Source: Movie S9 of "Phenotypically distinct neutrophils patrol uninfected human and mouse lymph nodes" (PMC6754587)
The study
The authors use flow cytometry, confocal imaging and intravital two-photon microscopy to ask whether neutrophils are found in mouse and human lymph nodes without infection, how they behave there, and how they respond to IgG immune complexes.

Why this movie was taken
It is part of the in vivo immune complex challenge. Popliteal lymph node of a living LysM-GFP mouse, imaged 2 hours after intravenous injection of OVAIC (whole ovalbumin pre-incubated with rabbit anti-ovalbumin antibody). Green is LysM-GFP, used here to show neutrophils; white is OVAIC. The blue signal is not explained in the caption or text, so its identity is unsure. White arrows, where present, are added by the authors. The file holds two time-lapse movies, each over about 12 min, so the printed clock probably restarts; the view also differs between the first and last frames. Z stack 40 µm, played at 2 fps. Scale bar 30 µm; clock printed in hours:minutes:seconds.

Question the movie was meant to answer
After intravenous injection, is immune complex visible in the lymph node, where is it relative to the green cells, and how do both behave over time?

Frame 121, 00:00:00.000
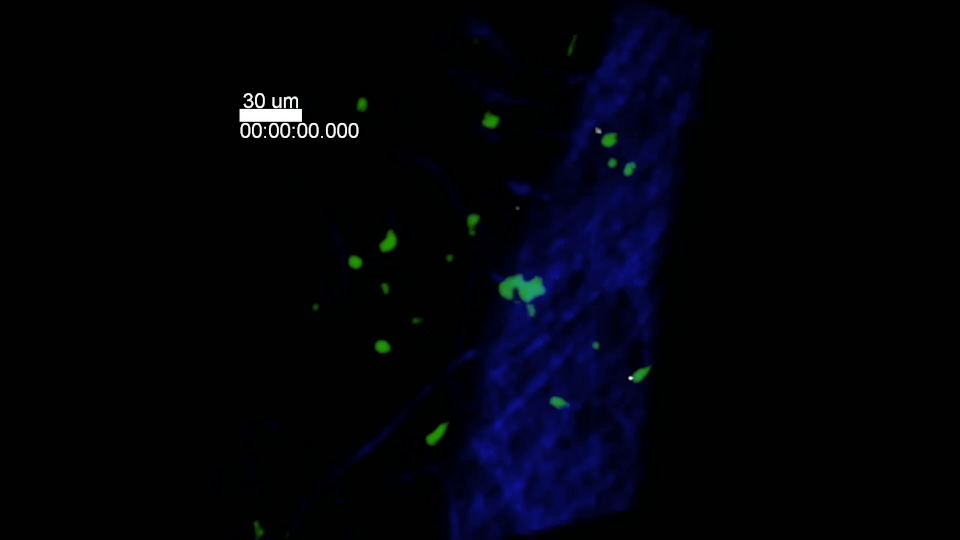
This is a popliteal lymph node in a living mouse, where lymph and blood-borne material meet resident and visiting leukocytes. LysM-GFP marks mainly neutrophils, although monocytes and some macrophages can also carry it. Neutrophils are fast amoeboid cells that enter nodes from blood or lymph, and their Fcγ receptors can bind IgG-coated antigen. The experiment asks whether ovalbumin–antibody complexes injected into the blood two hours earlier reach the node, and whether these cells meet, carry or ignore them.

At the start, GFP-positive cells are sparse and mostly single. Some are rounded and about 7 µm across; others are elongated or tapered, a shape that suggests crawling but cannot prove it in one frame. One group of touching cells, roughly 20 µm wide, could be an early cluster or a chance overlap in the 40 µm stack. Collagen, as the movie's own title card labels it, forms a fibrous sheet and thin strands; the sheet is probably the node's capsule, though no other landmark confirms that.

Immune complex is already present, but only as a few specks. The brightest abuts the blunt end of a tapered cell at the sheet's edge, another lies beside a rounded cell, and a faint one sits apart. Contact is plausible; binding or uptake is not yet shown.

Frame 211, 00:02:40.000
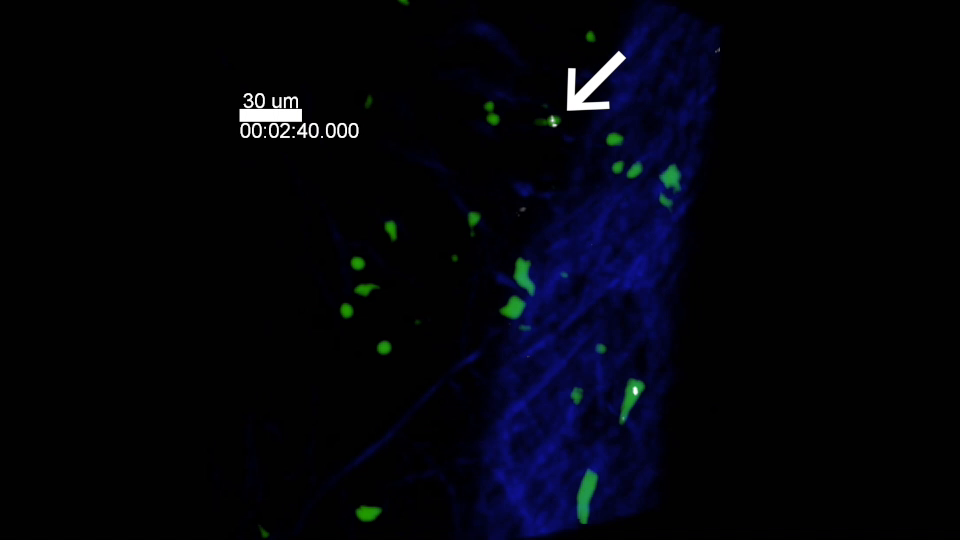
At least two neutrophils now appear to be carrying immune complex. The tapered cell at the sheet's edge, which had one speck at its blunt end, has by 0:40 a second, larger deposit over its body, and by 1:20 a larger profile with several bright specks. By 2:40 it is about 23 µm long, with complex in its broad end and a faint speck at its narrow tip. Cargo that stays with a reshaping cell favours binding or phagocytosis, probably through Fcγ receptors, although a projection cannot separate surface from interior. The cell began against the limit of the imaged volume, so some of the new cargo may have entered view already on the cell, and fresh uptake is not shown. A second complex-bearing cell appears at the arrow by 2:40 where none was visible at 2:00. It probably arrived already loaded, by crawling in from another depth or through a vessel.

Loading is selective: the speck beside the rounded cell disappears without visibly entering it, and most cells carry none. Motility is mixed too, with one unloaded cell apparently covering about 50 µm (near 19 µm/min) while several rounded cells stay put. The earlier "cluster" separates, so it was a brief contact or overlap rather than a stable swarm.

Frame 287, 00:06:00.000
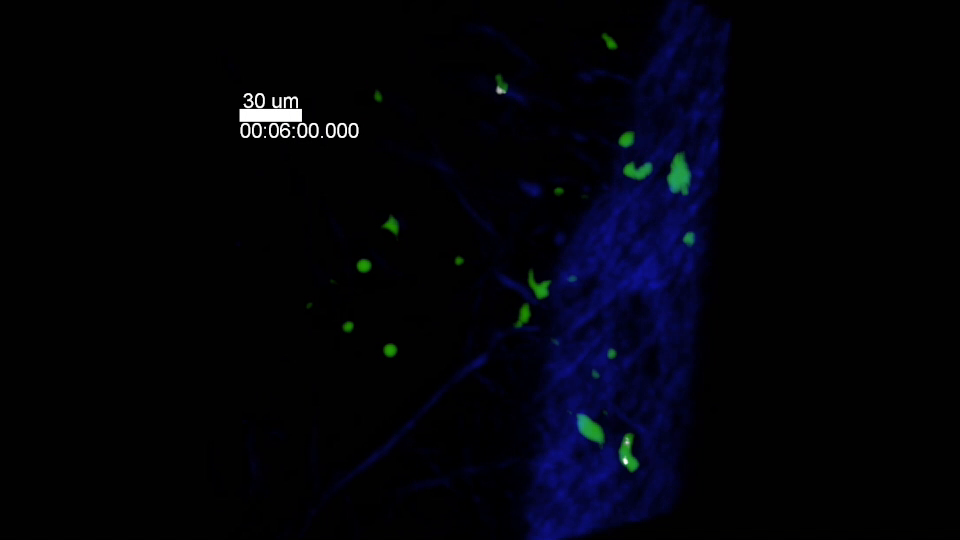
Loaded neutrophils are now moving complex through the tissue. The cell arrowed earlier migrates steadily about 30 µm (near 10 µm/min) with its specks, which strengthens stable attachment or uptake over chance contact. The complex rides mostly at the leading side until 5:20, when it is a bright cap. By 6:00 the complex has hardly moved, while the cell body has passed to its other side. Cortical flow probably swept it rearward, though the cell may have crawled past a tethered deposit. The brighter cap could be clustering, fresh capture or a depth change.

The loaded cell over the fibrous sheet travels about 25 µm, slowing after 4:00, while its specks redistribute from end to end, as cytoplasmic streaming of internalised cargo would do. An unloaded cell crawls up beside it and gains no visible complex, so there is no sign of transfer.

Not all complex is on GFP-positive cells. A lone speck near the sheet's margin is dim at 2:40, brighter at 4:00 and 4:40, then lost from view at 5:20, always at one site and about 12 µm from the nearest GFP-positive cell; matrix or a GFP-negative cell probably holds it. Other unloaded cells round up or extend protrusions almost in place.

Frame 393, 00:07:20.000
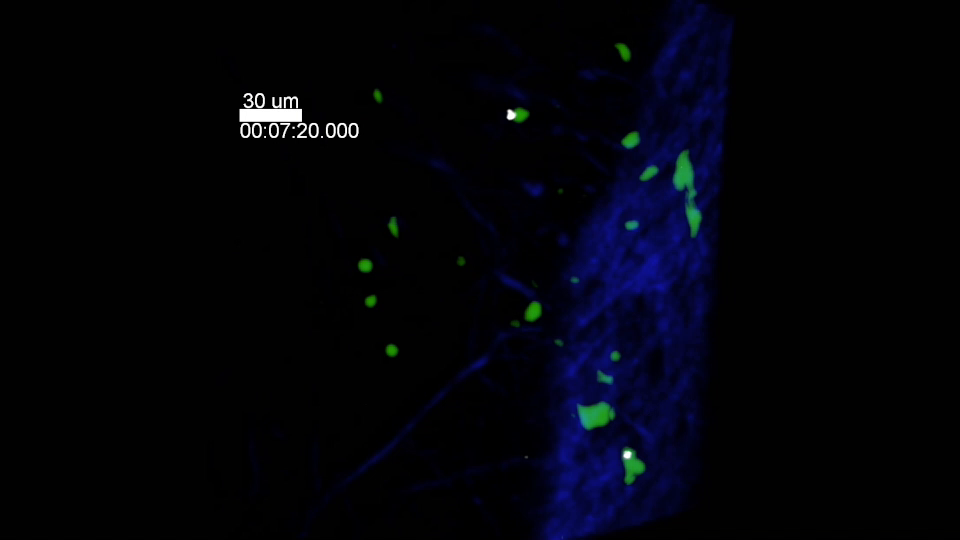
Both loaded neutrophils keep their immune complex while changing shape. The migrating cell and its cargo advance about 11 µm together by 6:40, with complex at the front. This argues against my earlier alternative of a tethered deposit. From 6:40 to 7:20 the complex nearly stalls while the cell body pivots around it, placing the cargo at the trailing side. Because the cargo protrudes beyond the GFP-filled body, it may be a surface cap, though a large GFP-excluding phagosome would look similar.

The cell over the fibrous sheet becomes lobed with little net travel, and its scattered specks give way to one compact bright spot. Receptor capping or vesicle gathering and fusion could explain this, as could specks overlapping in projection.

Farther along the sheet, more than 100 µm from the loaded cell there, an unloaded cell extends to about 23 µm and meets a larger GFP-positive body, so contacts form without visible complex. The clock then holds at 7:20, so the subsequent stillness is not cell arrest.

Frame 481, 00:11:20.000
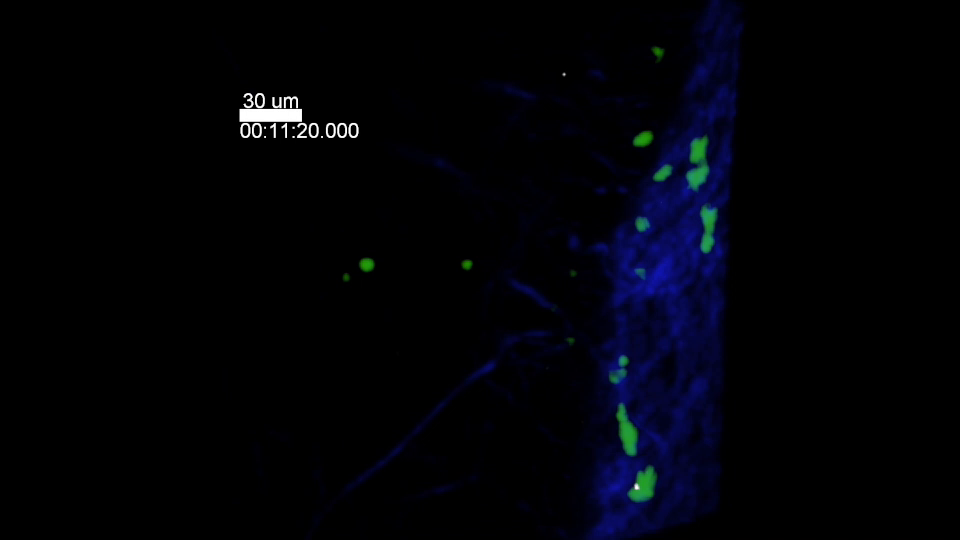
The two immune complex-bearing neutrophils now diverge. The one over the fibrous sheet keeps its cargo while moving little relative to its neighbours. Its compact spot resolves into a large and a small speck by 8:00, becomes one large bright deposit at 10:00, splits into smaller specks at 10:40, then leaves one small spot at the cell's flank at 11:20. Cargo repositioning, perhaps as vesicles or surface caps, is likely; the changing brightness does not establish degradation.

The formerly migrating cell still holds complex at 8:00 but shows none at 8:40. A small speck returns beside it at 9:20, is gone at 10:00, and the cell itself is absent by 10:40. Intermittent visibility suits cargo leaving the imaged depth better than a clean release. Several rounded cells also vanish nearly in place while the collagen sheet's margin retreats roughly 20 µm past a rounded cell that stays put. That pattern fits tissue drifting in depth, so neutrophil exit cannot be inferred.

The large unloaded body narrows into a roughly 25 µm column pointing toward the loaded cell, and the neighbouring GFP-positive pair separates. These contacts remain dynamic, with no visible complex transfer.

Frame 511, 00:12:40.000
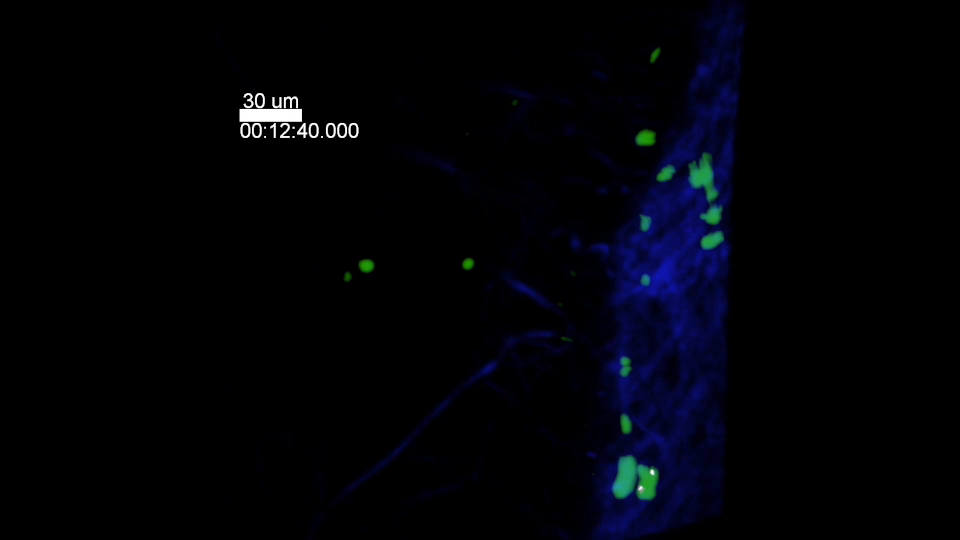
An unloaded neutrophil closes in on the complex-bearing cell and settles against it. The column seen earlier resolves into two bodies, so it was probably two touching cells rather than one elongated cell. The smaller stays behind at about 10 µm long, while the larger travels roughly 20 µm in 80 s (near 15 µm/min) and lies flank to flank with the loaded cell by 12:40. Such direct travel could reflect attraction, perhaps by a chemoattractant such as LTB4, but one approach along the sheet could equally be chance.

The loaded cell barely moves, yet its single spot becomes three specks by 12:00, then two at opposite ends. This fits cargo in separate vesicles or surface patches moving within the cell. The newcomer shows no complex, so contact has not produced visible transfer.

Elsewhere on the sheet, unloaded cells extend protrusions and re-form contacts, while the two bright rounded cells left away from it stay put. Position alone does not explain this, because earlier in the movie both an unloaded and a loaded cell crawled quickly away from the sheet.

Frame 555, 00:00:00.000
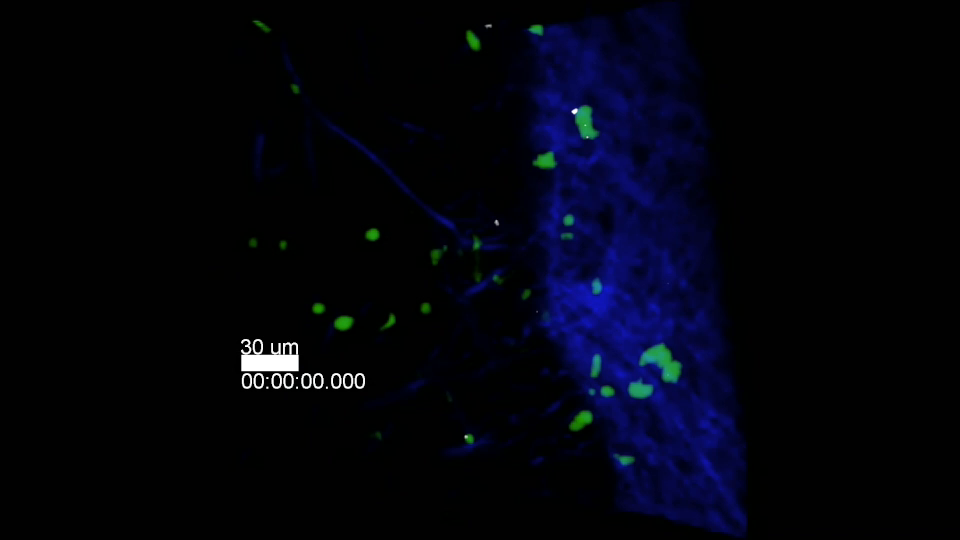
The clock restarts here, so this is the second time-lapse, and nothing that differs from the last frame counts as cell movement or a change over 12 minutes. It very probably shows the same tissue from its other face: the collagen sheet and long strand match the earlier field when it is mirrored, and only then. I would not treat it as an independent replicate, and whether individual cells are the same is not settled.

Immune complex is again sparse and mostly associated with only a few neutrophils. An elongated cell over the sheet, about 17 µm long, has a bright deposit against one end and two small specks overlying its body, as expected if binding at the surface and uptake coexist. A small rounded cell away from the sheet also carries a speck. At least two other deposits touch no visible GFP-positive cell; they may be free, tethered to matrix or held by GFP-negative cells, such as macrophages. One of them, between the sheet and the strand, falls at about the mirrored site of the lone speck seen in the first time-lapse, so it is perhaps the same deposit. Most neutrophils, including a group in contact on the sheet, show little or no complex, so clustering does not require visible cargo.

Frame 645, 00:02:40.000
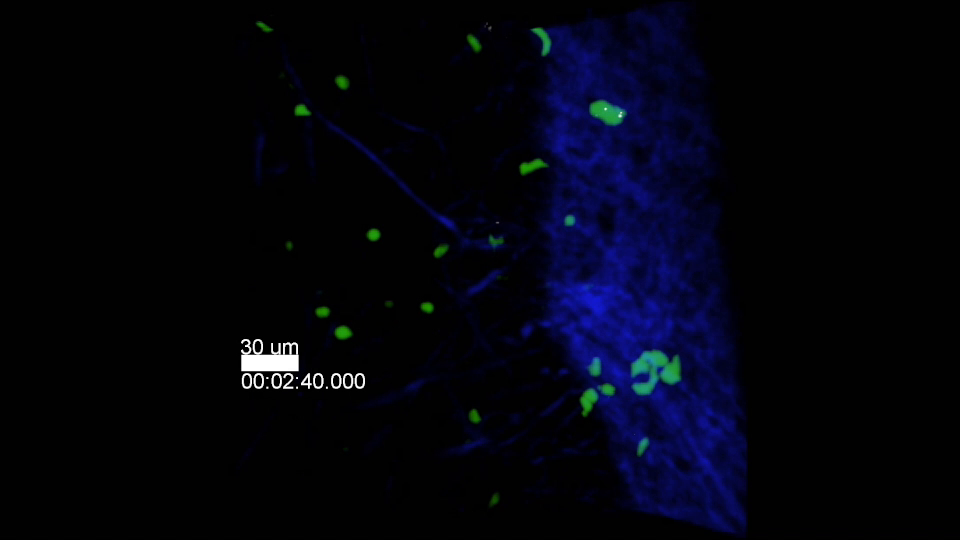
The complex-bearing neutrophil turns and crawls farther over the fibrous sheet without dropping its cargo. It bends into a crescent by 0:40, swings roughly a quarter turn by 1:20, then becomes a compact oval, with a net shift of only about 12 µm (near 5 µm/min). The deposit that began against one end follows the cell, and by 2:00–2:40 the visible specks overlie the body. This favours attachment at the surface followed by engulfment, although cell rotation would look similar in projection.

By contrast, the deposit between the sheet and the long strand stays in place while dimming almost to nothing at 1:20–2:00 and faintly returning at 2:40. A GFP-positive cell lies about 8 µm away by 2:40 without visibly collecting it, so this deposit is probably tethered or held by a sessile, GFP-negative cell. The rounded cell's speck is gone at 0:40 while the cell is still there, and the cell itself is lost from view by 1:20; both may simply have left the imaged depth.

Neutrophils on the sheet gather into a ring about 25–30 µm across, with little or no complex, probably driven by adhesion or local chemoattractants rather than their own cargo.

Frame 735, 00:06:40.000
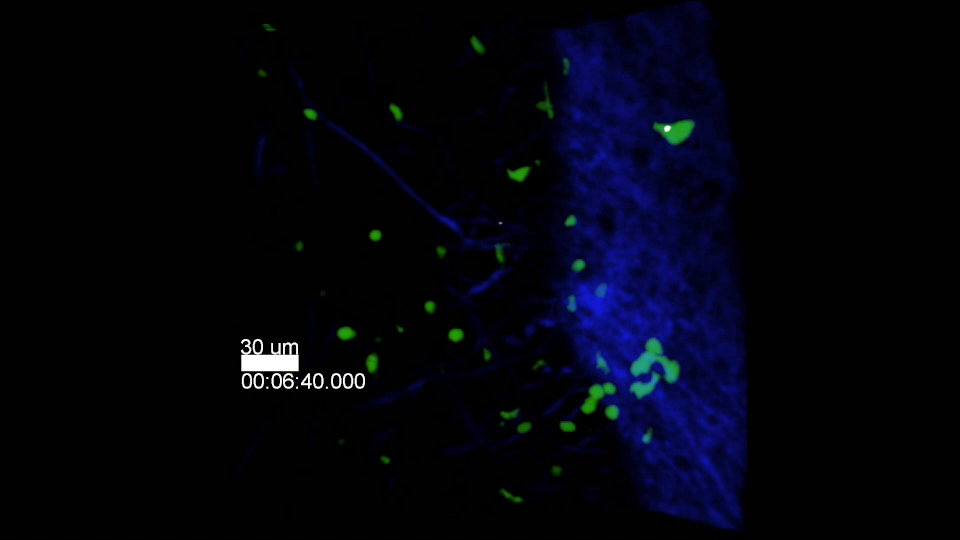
The complex-bearing neutrophil keeps migrating over the sheet, about 37 µm in four minutes (near 9 µm/min), while gathering its cargo and shifting it to its rear. Its specks travel with the cell, and one sits at the leading end at 4:40. A larger deposit forms by 5:20 and barely advances until 6:00, while the lobed body flows past it. By 6:40 the cell drags one bright spot in its narrow trailing end. This fits rearward actin flow capping receptor-bound complex at the uropod, though merging phagosomes or overlapping specks remain possible.

The deposit beyond the sheet comes and goes from view at the same site, and the nearby GFP-positive cell extends away without taking it, supporting tethering or sessile capture.

The neutrophil ring compacts, then reopens, again without obvious cargo. More GFP-positive cells appear along the sheet's edge and beside it; they probably crawled into view, although depth drift could contribute, so recruitment by complex is not shown.

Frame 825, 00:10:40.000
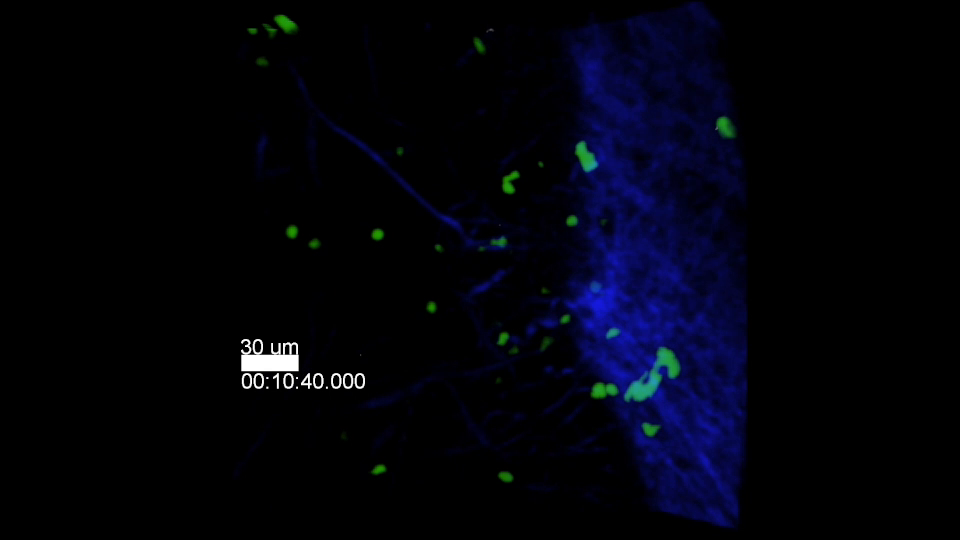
The loaded neutrophil continues across the sheet, about 25 µm in four minutes (near 6 µm/min), while its visible cargo shrinks. The bright spot rides in its tail until 8:00, which supports rearward capping at the uropod. At 8:40 the cell is broad and almost no complex is detected. Small specks reappear over its body at 9:20, and a faint one remains at the trailing side by 10:40. Internalised cargo splitting among vesicles could explain this, as could depth or masking by the GFP; neither degradation nor release is shown. The cell's smaller final profile comes from reaching the edge of the imaged volume.

The deposit beyond the sheet again flickers at one site while the nearby GFP-positive cell realigns along the strand without taking it, probably guided by the fibre.

The ring opens into a chain about 38 µm long, and an unloaded cell crawls onto the sheet from its edge. Neither shows clear complex, so contact and migration here need no visible cargo.

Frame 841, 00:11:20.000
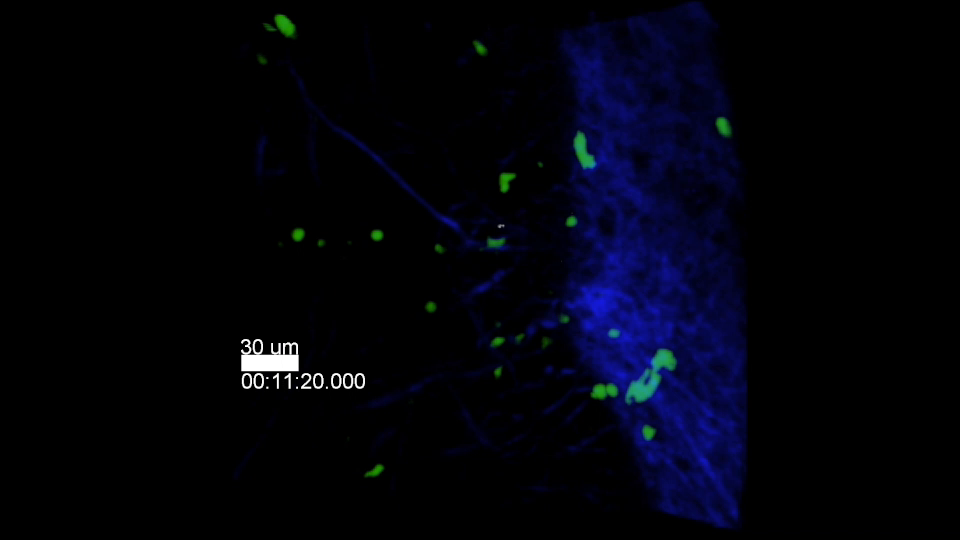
The immune complex deposit beyond the sheet brightens again at its old site, now as two adjoining specks, while the GFP-positive cell beside it still does not take it. That cell has become a shallow cup, about 10 µm wide, with its concave side toward the deposit. A gap of roughly 6 µm remains, so calling this a phagocytic cup would be a guess; the cell may simply be bending along the fibre.

The previously loaded neutrophil, at the edge of the imaged volume, barely moves and loses its last visible speck. Clipping or depth could hide the cargo, so release or degradation is not shown.

Without visible complex, a cell at the sheet's margin stretches to about 20 µm, while the upper member of the chain draws into a compact body but stays in contact. A dim cell on the sheet and one well away from it disappear in place, probably by leaving the imaged depth.

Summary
Neutrophils patrol lymph node tissue by amoeboid crawling, and their Fcγ receptors can bind and internalise IgG complexes (PMC6718464). In the first time-lapse, immune complex begins as a few specks, some beside GFP-positive cells. By 2:40 two cells appear to carry it, at least one probably already loaded when it came into view. One migrates at roughly 10 µm/min with its cargo until about 6:40, then is lost from view by 10:40, probably through depth drift. The other stays over the collagen sheet, probably capsule, while its specks merge, separate and reposition through 12:40, when an unloaded cell lies against it.

The second time-lapse very probably shows the same tissue from its other face, because its collagen matches the first field only when mirrored. One loaded cell crawls over the sheet at about 5–9 µm/min, its deposit shifting to the trailing end by 6:40. The visible cargo drops sharply at 8:40 and is gone by 11:20, when the cell is at the volume's edge. Another deposit recurs at one site near a cell that never visibly takes it. Neutrophils with little or no visible complex cluster as a ring, then a chain.

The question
Partly answered. Immune complex is visible from the first frame of both time-lapses, but sparse. Some travels with a few GFP-positive cells (first: 0:40–12:40 on the sheet cell and 2:40–8:00 on the migrating cell; second: 0:00–10:40), and some lies apart from them (first: 2:00–4:40; second: 0:00–11:20, intermittently). Co-migration through turns and shape changes supports attachment or uptake, but the projection does not separate surface from interior. Most neutrophils carry no visible complex, and both loaded and unloaded cells range from motile to nearly still. The paper's recording of an unstimulated node, taken at the same 40 s interval, shows GFP-positive cells at least as mobile (median near 3 µm/min, against about 2 here). Motility is therefore not in itself a response to complex, although fields and animals differ. Without a matched control, the movie cannot show that complex recruited cells or changed their behaviour. The second sequence should not be counted as an independent sample.

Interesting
Cargo moves within loaded cells, concentrating at the trailing end (second, 5:20–8:00) and splitting or merging elsewhere. This could be receptor capping at the uropod or phagosome traffic. Repositioning is fairly certain; its mechanism is not. Membrane and pH-sensitive labels, with Fcγ receptor blockade, would test it.

Neutrophils with little or no visible complex form contacts on the sheet, a ring by 2:40 that becomes a chain by 10:40 (second). Local chemoattractant, adhesion or a confining structure could hold them there. Clustering is clear, its cause a guess. Compare uninjected nodes, block LTB4 receptors or integrins, and label vessels.

One deposit recurs at a fixed site while a GFP-positive cell roughly 6–10 µm away does not take it (second, 2:40–11:20). It falls at about the mirrored position of the lone speck in the first time-lapse (2:00–4:40), so it may have stayed there across both. A GFP-negative macrophage or matrix could hold it; in other work, lymph node sinus macrophages take up immune complexes (PMC5418465). Persistence at the site is likely, the holder unknown. CD169 or other macrophage labelling, and control complexes made with Fc-silent antibody, would help.

